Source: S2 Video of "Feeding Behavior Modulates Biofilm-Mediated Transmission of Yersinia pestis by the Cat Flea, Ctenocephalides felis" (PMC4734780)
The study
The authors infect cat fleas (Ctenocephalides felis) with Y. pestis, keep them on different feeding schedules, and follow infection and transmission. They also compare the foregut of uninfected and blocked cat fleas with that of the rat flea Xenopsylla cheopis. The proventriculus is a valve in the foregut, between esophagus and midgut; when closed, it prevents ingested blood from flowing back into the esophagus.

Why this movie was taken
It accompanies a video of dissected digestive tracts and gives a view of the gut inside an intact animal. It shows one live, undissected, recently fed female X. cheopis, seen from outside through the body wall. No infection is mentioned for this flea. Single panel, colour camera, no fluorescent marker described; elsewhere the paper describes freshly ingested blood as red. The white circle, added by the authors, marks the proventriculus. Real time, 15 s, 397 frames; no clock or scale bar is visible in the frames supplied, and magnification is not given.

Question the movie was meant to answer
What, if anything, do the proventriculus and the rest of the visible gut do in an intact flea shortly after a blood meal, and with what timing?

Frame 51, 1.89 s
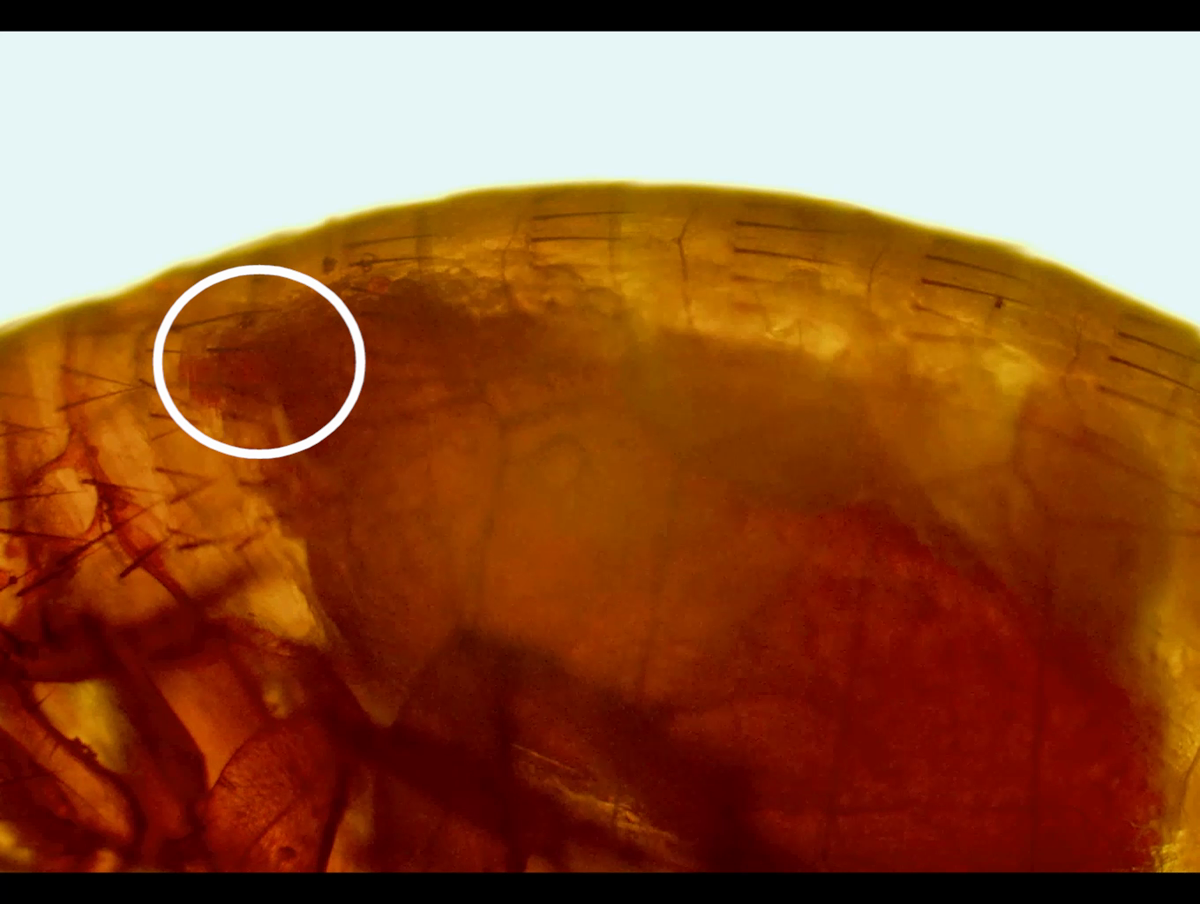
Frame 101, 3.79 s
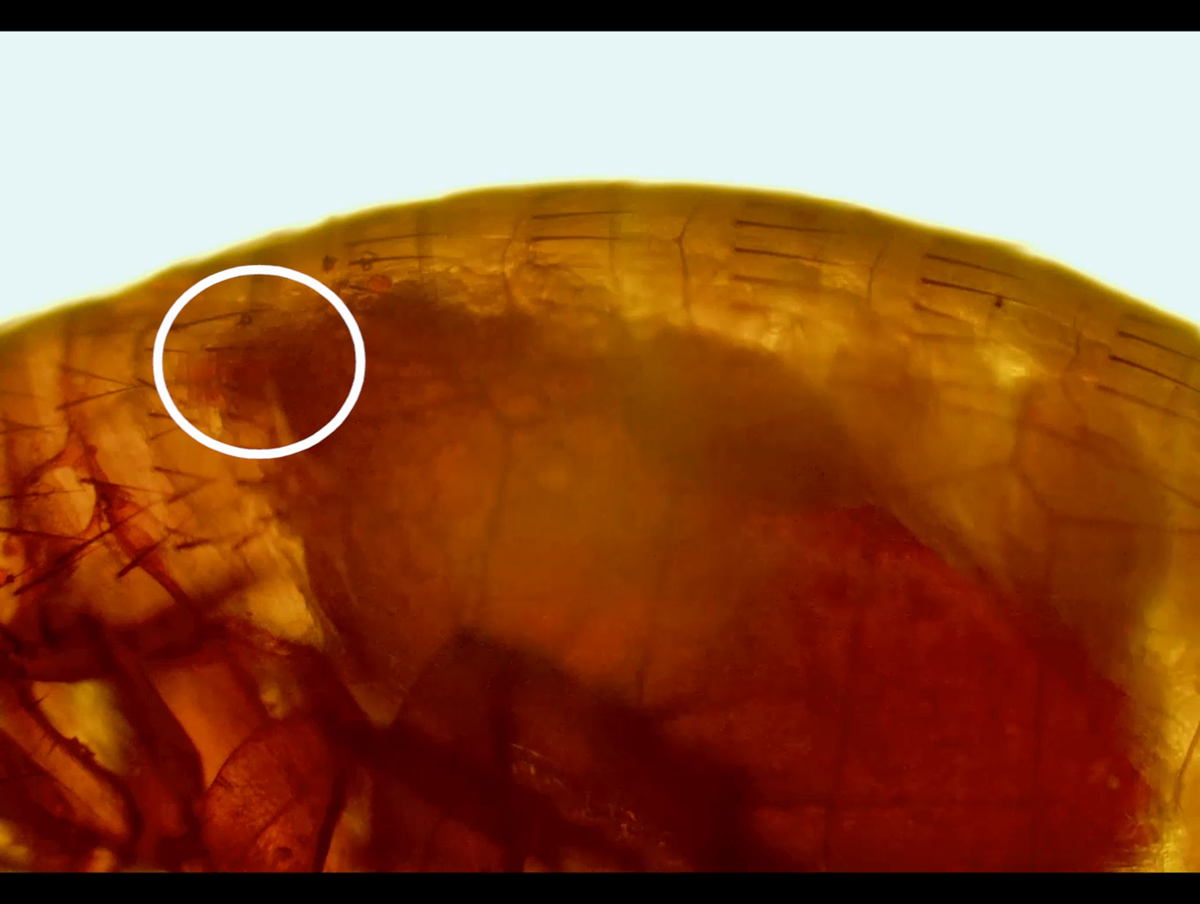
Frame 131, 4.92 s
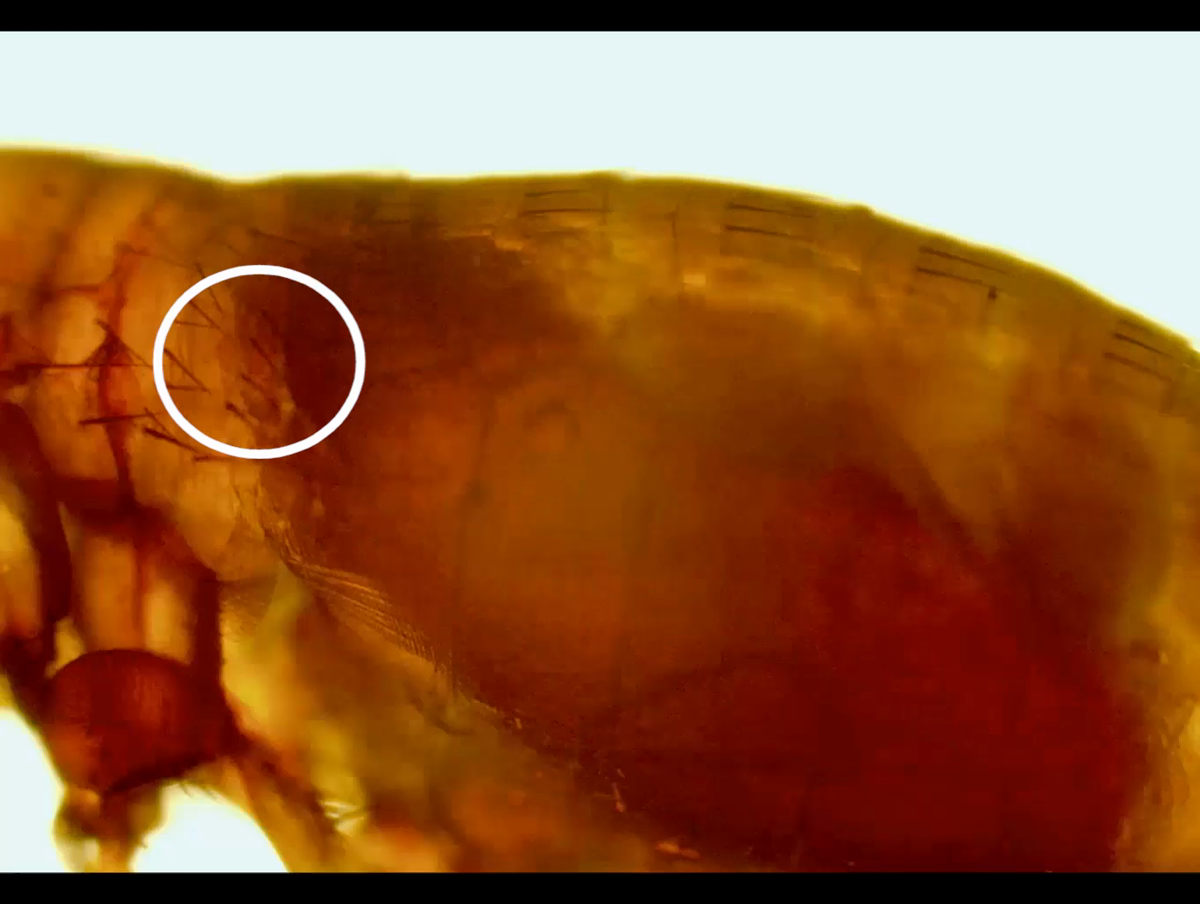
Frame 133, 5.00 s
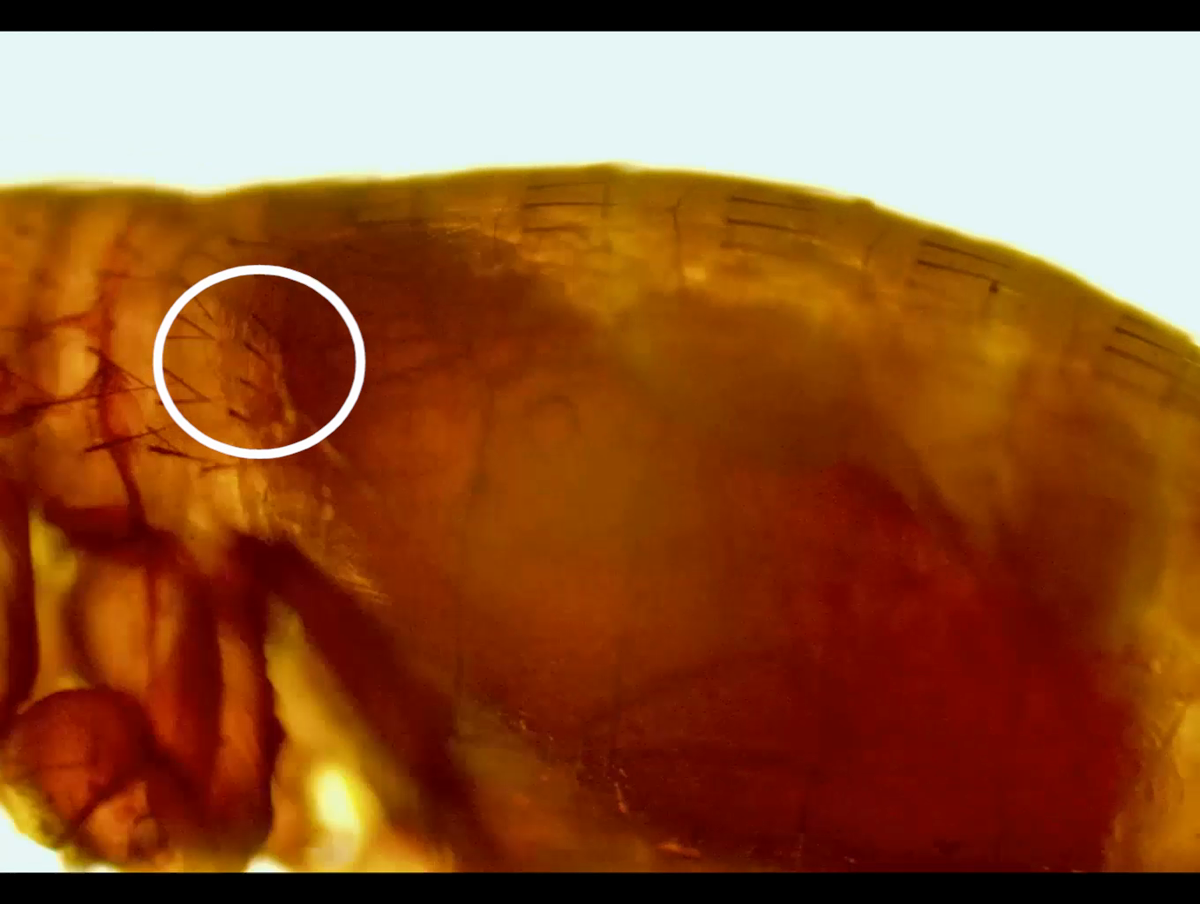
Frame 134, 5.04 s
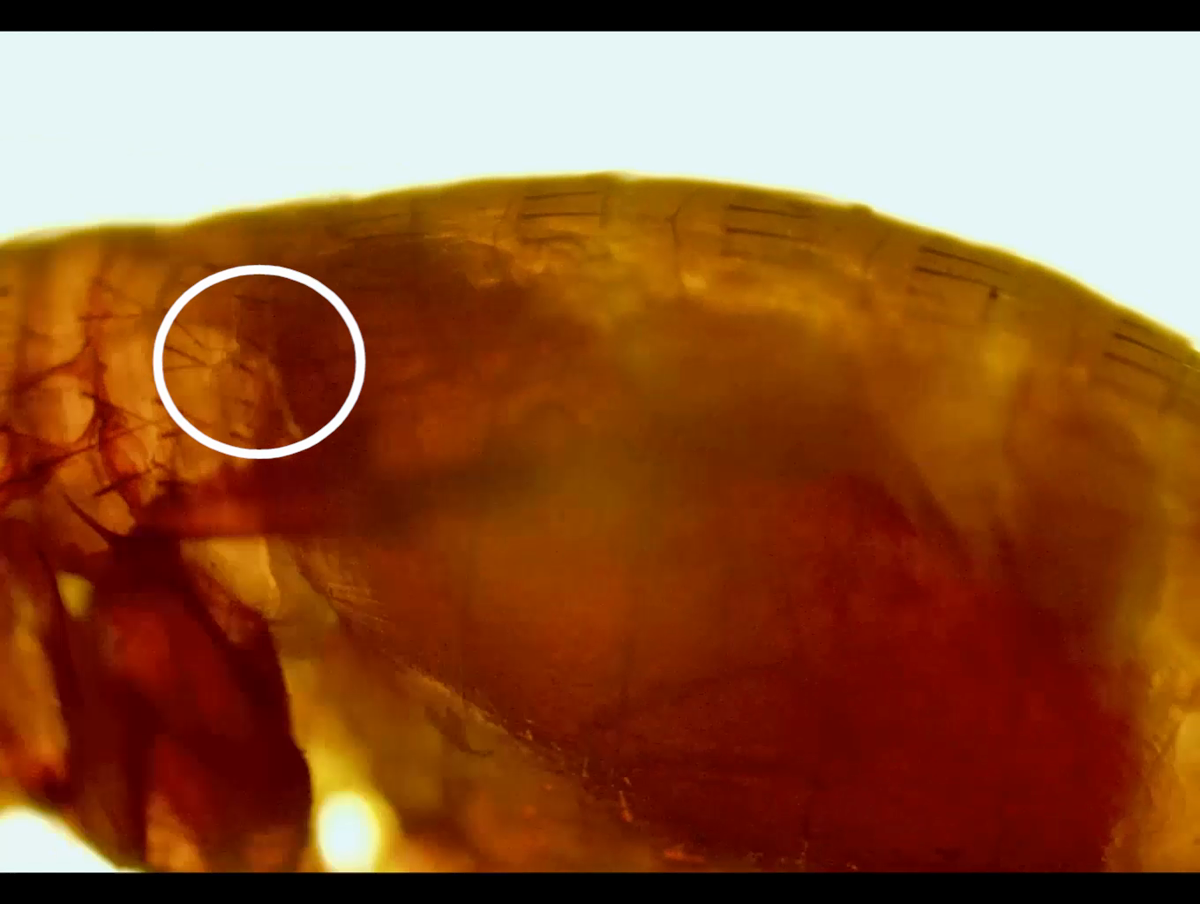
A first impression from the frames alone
The full midgut repeatedly squeezes from rear to front, toward the valve that holds the meal in. Seen: five waves start at the rear of the meal, near 1.1, 3.85, 6.5, 9.05 and 12.4 s. Each indents the dorsal edge, then the lower edge, then both edges near the coxae and valve, about 1.3-1.5 s after onset where the end can be followed. No wave runs the other way. Known: the proventriculus must stop backflow, and reflux past a fouled valve matters for plague transmission. Inference: the intact gut churns by reverse peristalsis, so even an uninfected valve is loaded from behind every few seconds. Background and question ask about timing but say nothing of direction.

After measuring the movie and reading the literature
Flea gut squeezes run forward, toward the valve
In one live, recently fed rat flea, five of five travelling squeezes of the visible midgut ran from rear to front, about every 2.6-3.4 seconds, while the foregut valve kept its own faster beat; whether the blood itself is pushed against the valve was not seen.

First, what could not be shown. No test here establishes that blood moves forward or that the valve is loaded from behind. A texture-flow test found no forward flow beyond quiet scatter in four of five waves, but the cuticle overlying the meal can hide flow. Valve beats did not change detectably near wave arrival, with only eight beats to compare. The only other movie shows no travelling midgut wave, though its gut is dissected, chilled and mostly out of frame.

What is seen is clear. In this one intact, recently fed rat flea, five of five travelling contractions of the visible midgut run from rear to front in 15 s. They start at about 1.2, 3.9, 6.5, 9.2 and 12.5 s, and move at 315-329 half-size pixels per second along the dorsal edge and 298-330 along the lower edge, where four could be tracked. They reach the coxae 1.34-1.48 s after onset. The tracking window assumed forward motion, so direction rests on the kymographs and on a two-way search, which found nothing comparable going rearward. At least one rear event, at frames 296-318, brightened without travelling.

Rolling of the gut is unlikely. The dorsal border moves inward 33-72 pixels in all five waves, while mid-body bristles stay almost still; bristles at the front moved up to 7.9 pixels in the first part, so the body was not wholly quiet. The same border test failed on the lower edge, where the evidence is the brightness band. A ring of muscle contraction fits best, and Fig 8F shows the muscle lattice. The rear of the gut meets the frame edge, so the origin is unknown, and the dorsal band fades before the valve.

The valve beats at 2.67 Hz, slightly faster than the legend's 'about twice every second'. 

The source legend already names 'peristalsis of the midgut' in this movie, and no passage found gives direction or timing. Figs 4, 7, 8 and 9 hold no motility data. The nearest paper opened, PMC7185726, invokes antiperistalsis moving bacteria from midgut into proventriculus; PMC5794196 films and counts midgut peristalsis in intact infected fleas. What is left as new is a measured direction, speed and interval in one flea. Munshi 1960 was not readable and may describe it.

The next step is several intact fleas filmed for minutes, whole abdomen in view, with beads in the meal.

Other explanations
1. Gut rolling or body rocking. For: front bristles move up to 7.9 px in the first segment. Against: mid-body bristles are nearly still, dorsal border shifts are 33-72 px, bands brighten on both edges at matching speed, and waves occur in quiet periods. 5%.
2. Standing contraction or lighting artefact. For: rear brightening at frames 296-318 does not travel. Against: r at or above 0.98 of position with time in the tracked waves. Under 1% for the five bands.
3. Restraint or leg kicking sets direction or rate. For: one held animal, kick between waves 2 and 3. Against: spacing 2.73 s before, 2.61 s across and 2.65 s after the kick. 15%, not excluded.
4. Fleas use both directions and this clip caught a forward run. Five waves from one flea cannot exclude it. 40%.
5. Abdominal or hindgut movement. May explain the non-travelling rear events, not the five bands. Under 5% for the bands.

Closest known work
Nearest: PMC7185726 (opened). Same: names antiperistalsis in X. cheopis and proposes that it pushes bacteria from midgut into the rear of the proventriculus. Differs: in the passages read it is invoked, not measured, and concerns infected fleas.
PMC5794196 (opened). Same: intact rodent fleas watched for valve contraction and midgut peristalsis, with videos; contents said to pass between the two compartments, citing Munshi 1960. Differs: infected fleas; no wave direction, speed or interval in the passages read. Its videos were not viewed.
PMC4734780 (source, opened): names midgut peristalsis in this movie, no direction or timing found.
PMC7526888 (opened): peristalsis starts soon after feeding; no direction found. PMC12654628 (opened): review, no wave direction found. PMC5230758 and PMC8194109 (opened): no match for the words searched.
PMC3727414 could not be opened; Munshi 1960 and Bacot were not read and may describe the direction.
Left as new: the measured direction, speed and interval in one uninfected, intact flea, beside an unchanged valve beat.

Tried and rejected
Meal flow by texture matching: no forward flow beyond quiet scatter in 4 of 5 waves; not conclusive, because the cuticle pattern lies over the meal. Edge-position test on the lower edge: failed, no usable border. Earlier wording that the ring is shallow was by eye and is dropped: the dorsal border shift is 33-72 px, although a light gap is not an exact wall depth. Valve coupling: no change in beat interval or amplitude near arrival; phase at onset scattered (0.30, 0.61, 0.81, 0.81, 0.51). Repeat in S1: no travelling band. First unguided peak search fitted waves 2 and 4 poorly (r 0.81 and 0.34); guided tracking, which assumes a forward speed to place its search window, replaced it, so direction rests on the unguided kymograph and on the two-way slant stack. Literature searches found no timed record.

